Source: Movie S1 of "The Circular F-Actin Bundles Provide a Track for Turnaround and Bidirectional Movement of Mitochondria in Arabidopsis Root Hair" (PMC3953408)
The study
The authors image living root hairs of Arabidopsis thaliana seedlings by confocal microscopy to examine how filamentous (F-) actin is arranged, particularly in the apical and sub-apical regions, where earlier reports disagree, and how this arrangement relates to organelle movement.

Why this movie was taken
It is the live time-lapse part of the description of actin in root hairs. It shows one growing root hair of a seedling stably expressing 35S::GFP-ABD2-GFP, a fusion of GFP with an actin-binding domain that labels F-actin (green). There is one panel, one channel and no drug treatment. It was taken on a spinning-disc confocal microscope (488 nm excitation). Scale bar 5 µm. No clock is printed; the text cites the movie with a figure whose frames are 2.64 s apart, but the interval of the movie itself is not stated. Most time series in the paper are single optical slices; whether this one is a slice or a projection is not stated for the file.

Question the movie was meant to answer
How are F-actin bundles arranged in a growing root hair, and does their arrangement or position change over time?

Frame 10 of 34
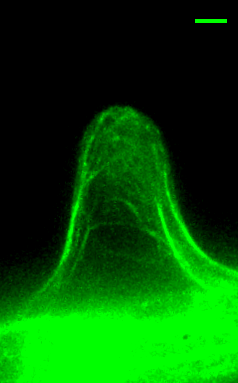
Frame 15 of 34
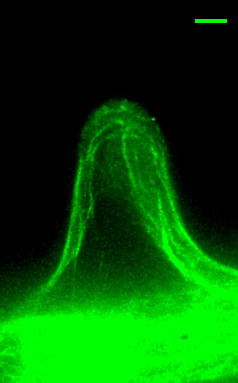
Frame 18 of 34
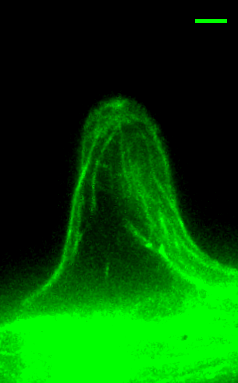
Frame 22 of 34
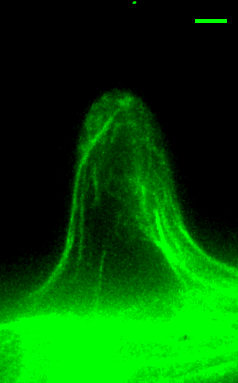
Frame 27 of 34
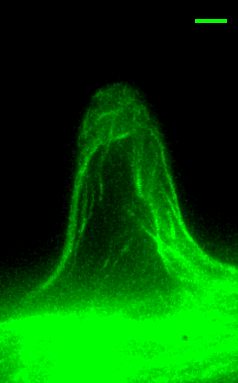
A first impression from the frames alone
Arches move against the advancing dark zone early on, but with the receding one later. Seen: in frames 8-10 two nested arches sink toward the base and fade by frames 11-12. Over the same frames the dim zone spreads tipward, first on the left, so actin and the zone move in opposite directions. In frames 23-30 a single arch instead lies on the zone's tipward edge and retreats with it. Inference: the arch is not simply a cap pushed by the vacuole. Bundles may be linked to the vacuole front only during retreat, when they could pull it back, while advance may follow release or loss of the arch. Alternatively, the early arches lie between vacuolar lobes or in another focal plane. The earlier notes describe both episodes but do not compare them, and the contrast bears on whether actin drives or follows the vacuole.

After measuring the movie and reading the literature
Actin arches and the dark zone beneath them
In one growing root hair, arched actin bundles sink toward the base twice; the front of a dark, probably vacuolar zone moves with them for part of each episode and jumps toward the tip in another part, so the two episodes are not the clean opposites first described.

The limits come first: this is one cell, one movie and two arch episodes. No tonoplast marker, z-stack, drug or mutant is available, so whether actin moves the vacuole cannot be tested. The one linkage test I could run came out negative: during the joint retreat the frame-by-frame steps of arch and dark edge do not correlate (median r 0.17).

The first reader described early arches sinking while the dark, presumed vacuolar, zone spreads tipward, and a later arch retreating with that zone. I measured arch and edge separately, masking bright bundles and using 30 combinations of threshold and column. These test robustness and are not independent samples.

Early, two nested arches sink and fade by about frame 12. From frame 6 to 9 the dark edge sinks with the lower arch in 25 of 30 combinations; the five exceptions are in the left columns, where the edge already moves tipward, as the reader saw. From frame 9 to 12 the edge moves tipward in 30 of 30, while the cytoplasm between and above the arches dims. So opposed motion is real but brief, and in part compares the arch with a region opening tipward of it.

Late, the edge first jumps tipward (frames 23-24, 30 of 30) while the arch barely moves. As the arch then sinks about 20 px (frames 24-27), the edge is mixed: tipward in 17, baseward in 12. Only from frame 27 to 33 do both recede, in 30 of 30, by a median of 31 px each. Even then the edge lies about 2-4 µm below the arch.

Each of the two episodes thus contains a joint descent and a tipward jump of the edge, in opposite order. This does not support assigning linkage to retreat and release to advance. The simplest account, inferred, is a dim zone with several pockets that open and fill around cytoplasmic bundles. Movement through the single optical slice may contribute and cannot be excluded, though drift, repeated frames and sudden intensity change were ruled out.

The paper prints both arches in Fig 4 and says that bundles change position, but does not discuss the dark zone. Links between actin and vacuole position are known from latrunculin-treated root hairs, NET4 work and a review. What is left as new is the separate timing of arch and edge in one hair, a modest addition.

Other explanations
1. Arch linked to the vacuole only during retreat, with advance following release (the reader's idea). About 10%. For: frames 27-33 net joint descent 30/30; early arches fade as the zone spreads. Against: the late front jumps tipward with an intact bright arch present (frames 23-24, 30/30); in the 'opposed' early episode arch and front first descend together (25/30); step sizes do not correlate in the retreat. Joint motion could not tell pulling from pushing or shared flow.
2. Focal or lateral change as the whole cause (an out-of-plane vacuole, or different bundles sliding through the slice). About 20%. For: single slices; the edge jumps within one frame (23-24); dimming is diffuse. Against: stable base, no sudden change in mean intensity, and the late arch can be followed through frames 23-33. Cannot be excluded.
3. The dark zone is the nucleus or another body rather than vacuole. About 5%. For: no marker. Against: it is large, irregular and runs to the hair base.

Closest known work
Nearest: PMC3953408 (opened, source): same movie and arches, arch movement noted. What is left as new is only the separate timing of arch and dark edge in 1 cell.
PMC3792037 (opened at passages): in root hairs, latrunculin B disorganises actin and large vacuoles approach the tip. Same link of actin and vacuole position; a drug response, no arches.
PMC9967756 (opened at passages): review; the large vacuole occupies the root hair shank with thick actin bundles, F-actin maintains transvacuolar strands, zone-specific vacuole formation not understood. The retrieved passages give no time course of arch and front.
PMC6801981 (opened at passages): actin-binding NET4A at constricted tonoplast, affects vacuole compactness; root epidermis.
PMC10511709 (opened at passages): NET4-RABG3 links actin to tonoplast; guard cell function.
PMC1190192 (opened at passages): tobacco tonoplast in 3D, strands supported by actin; other cell type.
PMC13596882 (opened at passages): nuclear movement in root hairs; a different phenomenon.

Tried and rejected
My first reading, that arch and front move in opposite directions throughout frames 23-27, was narrowed: the tipward move is mainly a jump at frames 23-24, and frames 24-27 are mixed (17 tipward, 12 baseward of 30). Rank correlation for frames 23-27 ranges from -1.0 in the right columns to positive at x100-104 and at threshold 65. Rank correlation as evidence of linkage in frames 27-33 was rejected after the step test (median r 0.17). Early rank correlation for frames 5-10 falls from 0.7-0.8 at thresholds 40-50 to -0.06 at 55-60, because the edge jumps at frame 10; for frames 5-9 masked it is 0.46-0.82 at x112-127 for thresholds 45-60 but inconsistent on the left. Duplicate frames, stage drift and sudden intensity change do not explain the motion. A wrong clock was considered, since 2.64 s per frame gives 4.5 µm/min tip advance, fast for a root hair (established knowledge), but the Fig 4 matches fit it.

